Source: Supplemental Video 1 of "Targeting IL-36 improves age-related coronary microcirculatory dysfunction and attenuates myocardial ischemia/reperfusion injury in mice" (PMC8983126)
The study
The authors image the beating heart of anaesthetised, ventilated female C57BL/6 mice, adult (2–4 months) or aged (18–19 months), and test what the cytokine IL-36 and its receptor do in the small vessels of the healthy and the ischemia/reperfusion-injured heart.

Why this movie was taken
It belongs to the test of IL-36 applied directly to healthy, uninjured hearts. A stabilizer ring fixed to the left ventricle reduces motion; PBS (control) or IL-36α, β or γ (200 ng/mL) is placed inside it and renewed every 15 min for 2.5 h, with 2-min recordings by spinning-disk confocal microscopy. Eight panels: columns PBS, IL-36α, IL-36β, IL-36γ; top row adult, bottom row aged. Green: neutrophils (PE anti-Ly-6G/Gr-1). Red: platelets (APC; the methods say anti-CD41, although the on-screen label reads Gr-1). Some tissue motion remains. The time after application, playback speed and scale are not given; whether one or several recordings are shown is unsure.

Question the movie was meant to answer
Does topical IL-36 affect neutrophils and platelets in coronary vessels of the healthy beating heart, and does this differ between cytokines or with age?

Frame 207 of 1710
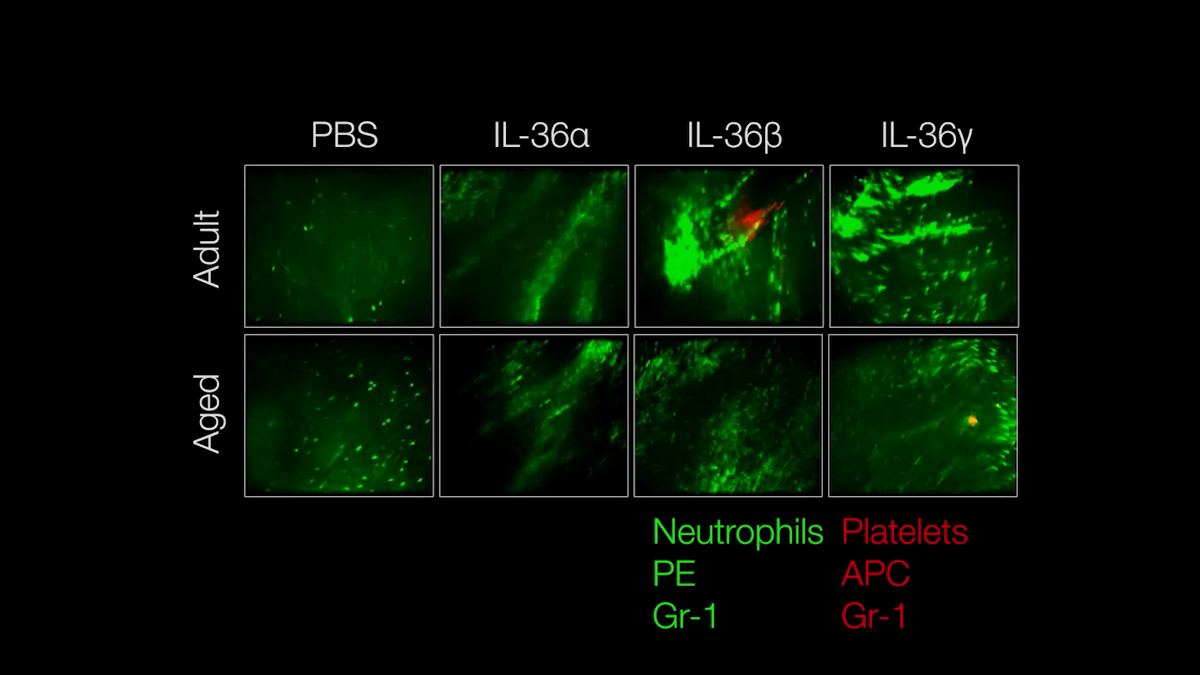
The living system here is the microcirculation of the outer left ventricular wall, where small coronary vessels feed capillaries running between cardiomyocytes. Mouse heart capillaries average only about 4 µm across [PMC8067837], narrower than a resting neutrophil, so even unstimulated cells must deform to pass, and a few that stick can hinder perfusion. Platelets normally pass singly without clumping. In cultured human skin microvessel endothelium, IL-36γ activates NF-κB and amplifies TNF-driven ICAM-1, but does not raise ICAM-1 alone [PMC7192413]; the test is whether IL-36 makes an uninjured heart's vessels adhesive.

Cytokine-treated hearts already hold more neutrophils than their controls. Under PBS, the adult heart shows only scattered Ly-6G/Gr-1-positive cells; the aged one has more, still mostly single, perhaps reflecting baseline age-related inflammation. With IL-36β or γ, adult neutrophils crowd into confluent masses and bead along narrow tracks, probably capillaries. With IL-36α, signal follows broader, hazier bands at both ages. Aged β and γ hearts carry many smaller, dispersed cells.

Platelets have massed beside neutrophils in the adult β heart, partly overlapping them, which suggests a thrombo-inflammatory aggregate; the aged γ heart has one compact focus with both markers. One frame cannot separate adherent from passing cells, and heartbeat smear may lengthen some profiles.

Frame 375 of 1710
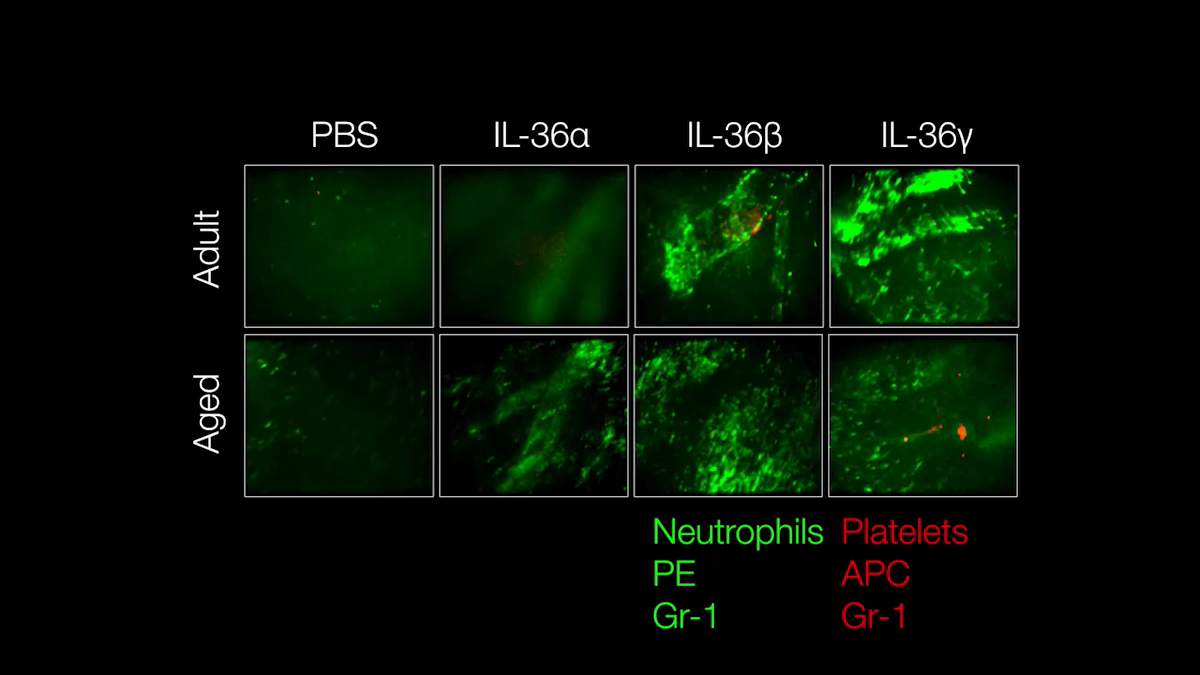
Neutrophils in the cytokine-treated hearts are mostly held in place. In the adult β and γ hearts, the same masses and beaded tracks return at the same sites despite large swings in brightness, as expected of cells adherent to endothelium or wedged in capillaries. The swings reflect the beating wall moving through focus, so they do not show recruitment or loss.

Platelets are also held, but at different scales. In the adult β heart, clumps in the straight neutrophil-lined vessel return to the same spots many times and the main patch keeps reappearing, so embolising pieces are unlikely. In the aged γ heart, the compact focus persists; its small neighbour and a thin platelet string come and go at fixed positions from the start, so they do not show growth. In the aged β heart, several parallel platelet streaks surface repeatedly along the muscle's grain, probably platelets lodged in capillaries. In the aged α heart, one small spot recurs beside the neutrophil tract.

The adult α heart also shows a loose platelet speckle at mid-field, but a fainter one flashes up in the aged PBS heart too, so part may be background.

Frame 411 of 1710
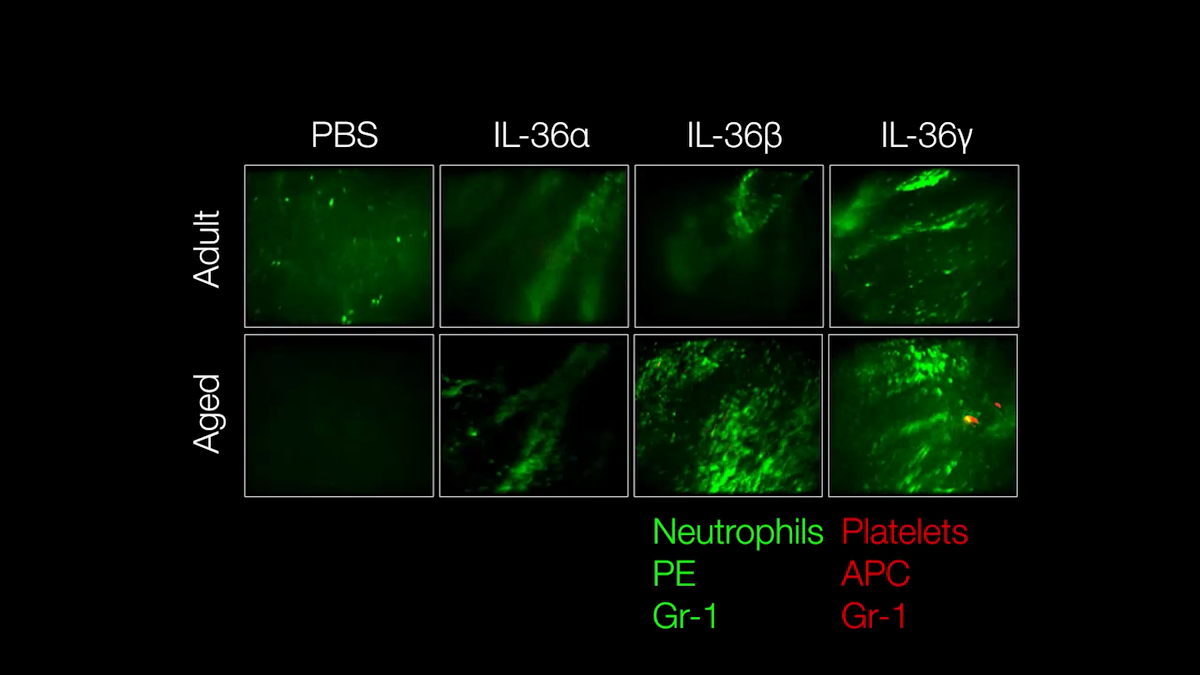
Neutrophils in the adult IL-36α heart now appear as a dense cellular lining. When the wall came briefly into sharp focus, the hazy band resolved into many small, closely packed cells along a broad tract with a thinner one beside it, then blurred again. This corrects the earlier contrast: the haze was mostly defocus, and α also loads vessels with neutrophils. The tract's width suggests a venule, the usual site of leukocyte adhesion in other tissues, rather than a capillary. The aged α heart keeps a similar branching pattern.

In the adult β heart, platelet clumps returned repeatedly along the straight neutrophil-lined vessel, again as expected of retained microthrombi moving through focus. The larger platelet patch vanished while the neutrophil mass stayed sharp, then returned, so the two may lie at different depths and overlap less than they seemed.

In the aged γ heart, the thin platelet string slipped out of view while the compact focus persisted, now again overlapping neutrophil signal; because the string has come and gone before, this does not show that it broke up. PBS hearts still show only separate cells.

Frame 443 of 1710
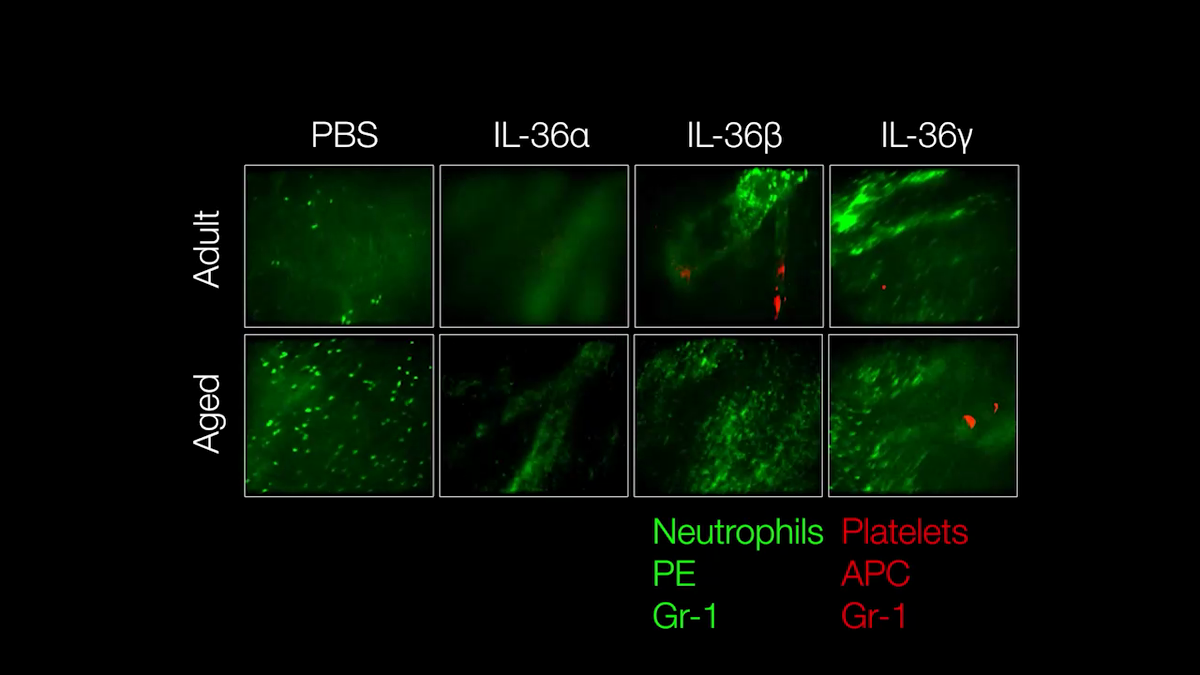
Platelets in the adult β heart are held as aggregates, which supports retained microthrombi. Two clumps along the straight, neutrophil-lined vessel keep returning in the same order, and they now stand out while the surrounding neutrophils are faint. A separate platelet focus also shows at the far edge of the neutrophil mass as the large patch drops from view, so platelets probably occupy several sites and depths.

The adult γ heart has one small platelet spot that reappears at the same place, so γ-treated adult vessels are not platelet-free, though this is far less than with β. In the aged γ heart, the compact focus persists, its small satellite is in view, and the thin streak briefly reappeared at its usual place, which fits platelets held along one small vessel.

With the wall in focus, the aged PBS heart shows many separate neutrophils, more than the adult control but without packed tracts. That fits age raising baseline neutrophil presence, with dense vessel loading seen only under cytokine.

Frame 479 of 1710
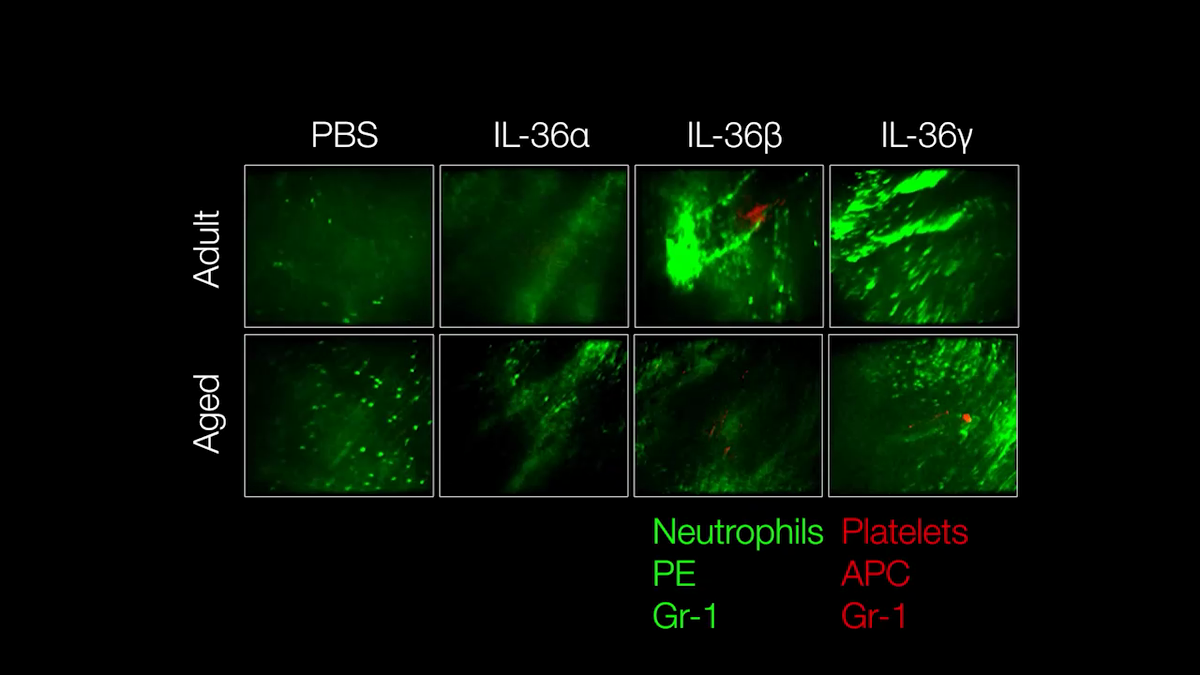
Platelets in the aged β heart again lie in fine parallel streaks, back at the positions where they surfaced before while the neutrophils around them changed from sharp to dim. Return to fixed sites favours platelets retained in capillaries over platelets passing through. The small spot beside the aged α tract has also returned to its place, which suggests a tiny retained deposit. The diffuse speckle beside the adult α tract came and went, and remains harder to interpret.

In the aged γ heart, the thin platelet string is back beside the persistent focus, where a narrow neutrophil track had surfaced several times. Both cell types therefore probably share one small vessel, where they could hinder flow together.

In the adult β heart, dense neutrophils fill the far edge of the mass where platelets showed moments earlier, and neutrophils bead the straight vessel while its clumps are hidden. The two populations probably lie close together but at different depths. Adult γ neutrophils also crowd between the larger tracts, consistent with capillary retention. PBS hearts show no evident platelet aggregates.

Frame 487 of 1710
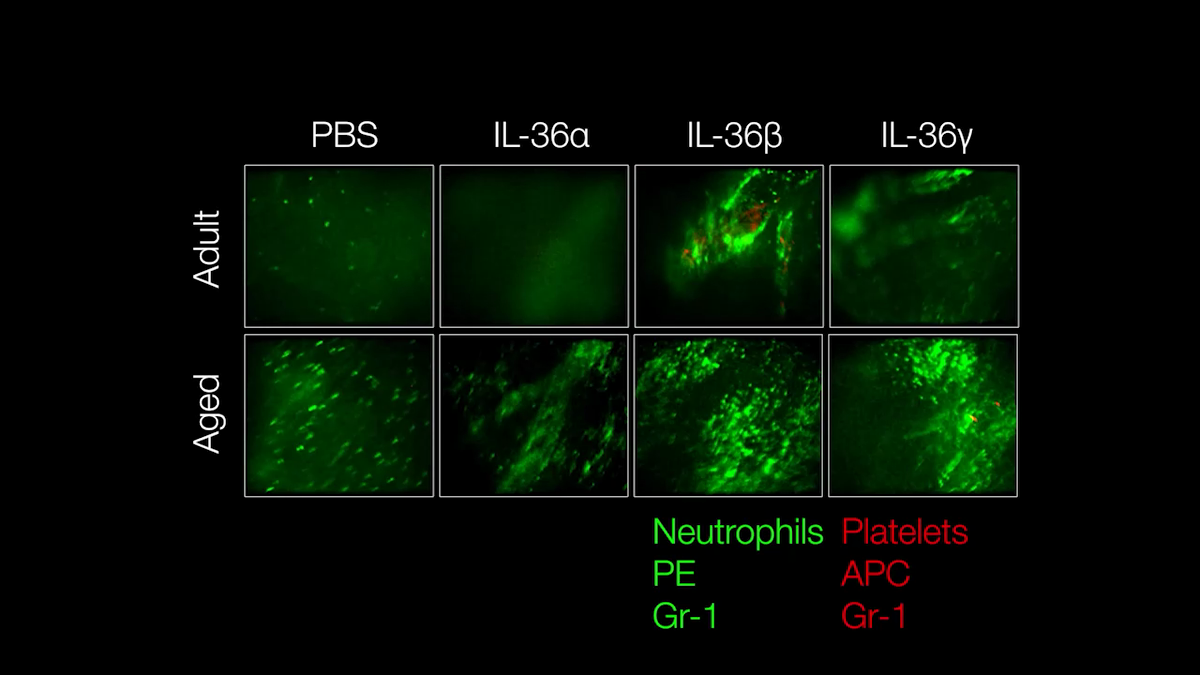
Neutrophils and platelets in the adult β heart occupy the same vessels at close range, consistent with mixed thrombo-inflammatory deposits. Neutrophils now border and interleave with the large platelet patch, platelets reappear at the far edge of the neutrophil mass, and a broken platelet strand runs between neutrophils in the straight vessel. Moments earlier that vessel showed nearly continuous platelet signal along much of its length, so it could be partly obstructed, though flow is not visible. My earlier emphasis on different depths was too strong, although wall motion still changes which cells are seen, and direct cell contact cannot be resolved.

Neutrophils in the aged β heart resolve into a crowded field of mostly discrete cells, far denser than in aged PBS. This suggests many are held across a capillary bed rather than along one large vessel. The platelet streaks are absent from this view, but they have already returned to the same positions several times, so they have probably only moved out of focus.

In the aged γ heart, the platelet focus and a small neighbour remain amid neutrophils.

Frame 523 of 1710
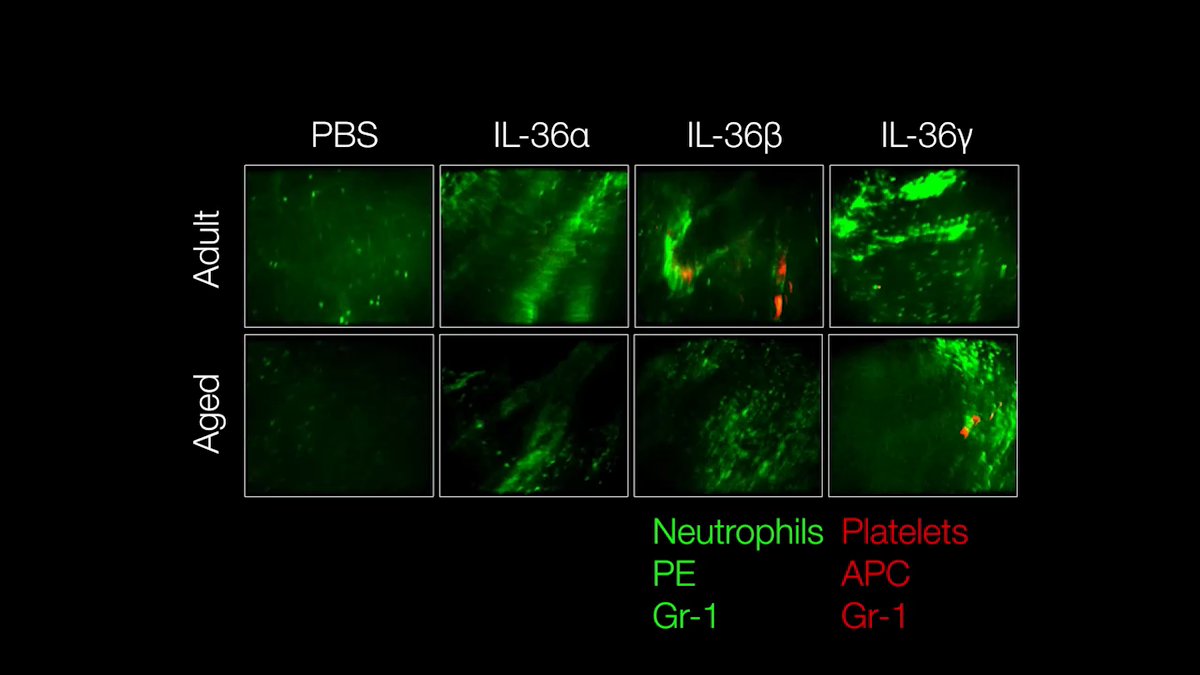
Platelets in the adult β heart remain lodged as aggregates, some of them platelet-dominated rather than evenly mixed with neutrophils. The large patch reappeared several times beside its neutrophil border, then dropped from view, while two elongated clumps now stand out in the straight vessel with almost no neutrophil signal around them. Their elongation along the vessel suggests that they fill part of its lumen. They look bulkier than in the last view, but they have looked as bulky before, so growth is not established.

In the aged α heart, platelet spots appeared again at one fixed site beside the branching neutrophil tract, with fainter ones nearby. This strengthens the case for small retained deposits. The adult γ heart's tiny platelet spot also recurs, now next to or overlapping a neutrophil, and its neutrophils pack a broad vessel, probably a venule.

The aged γ focus persists with neighbouring pieces, consistent with a stable microthrombus. PBS hearts still lack evident aggregates, although a few adult PBS neutrophils stay put, so some retention is basal.

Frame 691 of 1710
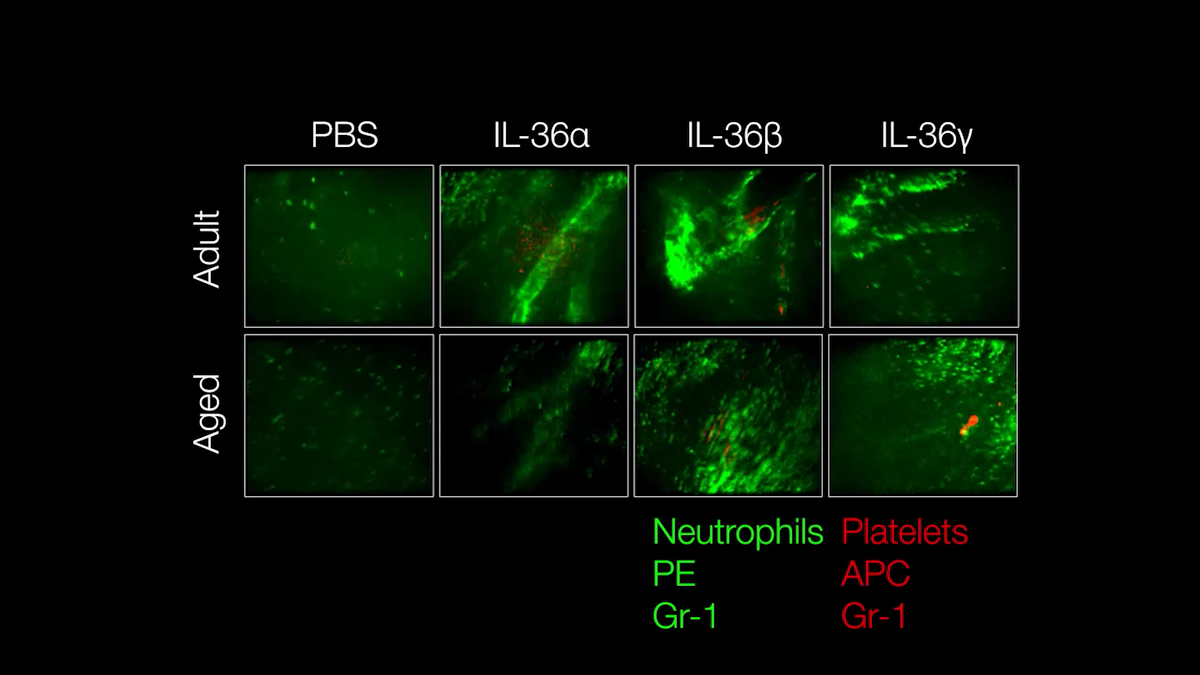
Platelets in the aged β heart appear to be held among the neutrophils. Fine streaks returned several times, sometimes among blurred cells and now among sharp ones, always at the same positions along the muscle's grain, which supports platelets lodged in capillaries.

In the adult β heart, the straight vessel's platelet clumps stay in place throughout, looking bulky at some moments and thin now, so there is no progressive growth. When best resolved, neutrophils form two rows with platelets between them, suggesting leukocytes adhering to the walls around intraluminal thrombus. A further platelet patch recurs beside the upper arm of the neutrophil tract, often while the original patch is out of view, consistent with separate deposits at different depths.

The adult α speckle has also returned. The adult PBS heart twice flashed a sparser mid-field speckle with a few discrete platelet spots, so minor platelet signal is basal and part of the speckle may be background. That control recording has since begun to repeat, so later adult PBS views add no new observations. The aged γ focus persists, with neutrophil signal at one end, and its platelet string briefly recurred, consistent with a stable mixed microthrombus.

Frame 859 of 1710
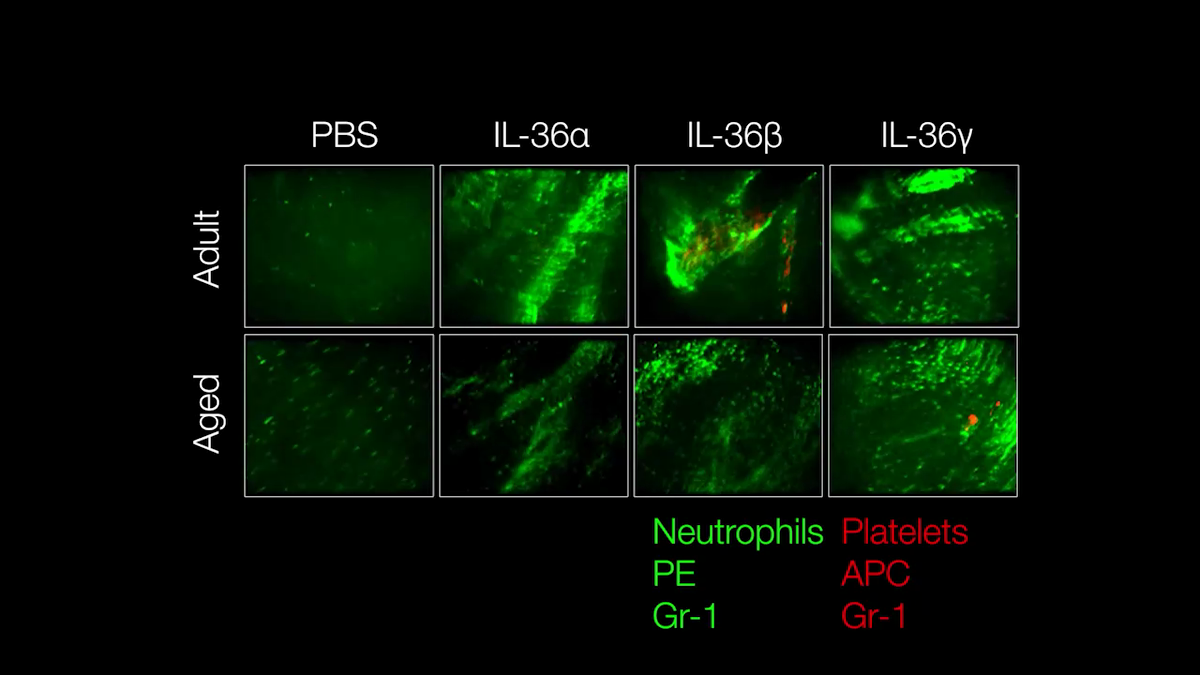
Platelets in the adult β heart form one extended deposit among neutrophils. In the clearest views, including now, platelet signal runs almost continuously from the main neutrophil mass to the upper arm, with neutrophils along its border and mixed within it. The patches I called separate deposits are therefore probably parts of one aggregate in a broad vessel, revealed piecemeal as the wall moves. In the straight vessel, the lowest clump stays lodged throughout and a platelet strand recurs above it, consistent with stable microthrombus without clear growth.

The aged β heart strengthens the case for trapped platelets: many parallel streaks stood out at once among sharply focused neutrophils, at the positions where they showed before, and dropped from view again. The adult α tract is now sharp without its mid-field speckle, so that signal is less constant and harder to place in a vessel.

Neutrophils keep their treated-vessel patterns, although the adult γ recording has begun to repeat. The aged γ platelet focus shrank to small pieces at times but never left view, supporting retention.

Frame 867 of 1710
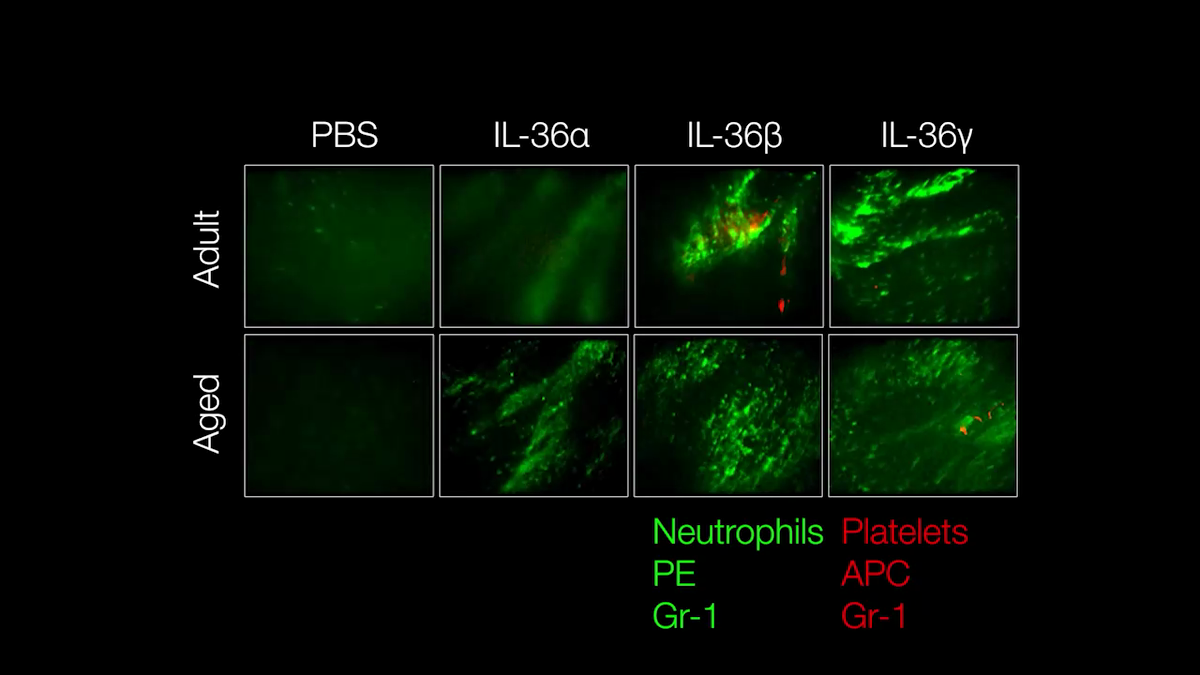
Platelets in the adult β heart stay lodged within a neutrophil-lined vessel. The deposit briefly appeared as a bare platelet patch, with neutrophils only along its thin border and far edge. Neutrophils then filled back in around and over it, too fast for recruitment, so the wall's motion was probably sampling a platelet-rich interior and a neutrophil-rich margin in turn. In the straight vessel the lowest clump never left, looking bulky and then narrow, while neutrophils line the segment above it; this again fits stable microthrombus.

The aged γ platelet focus, briefly a rod with neutrophil overlap at one end, now shows as a short, curved chain of pieces. Platelets probably follow a bend in one small vessel, though fragmentation is possible.

Neutrophils in the aged β heart fill the central capillary field densely, this time without platelet streaks; the streaks stood out among equally sharp neutrophils shortly before, so their absence here says little about retention. The adult α speckle showed beside both the sharp and the blurred tract, so it does not follow the tract's focus and may be partly background.

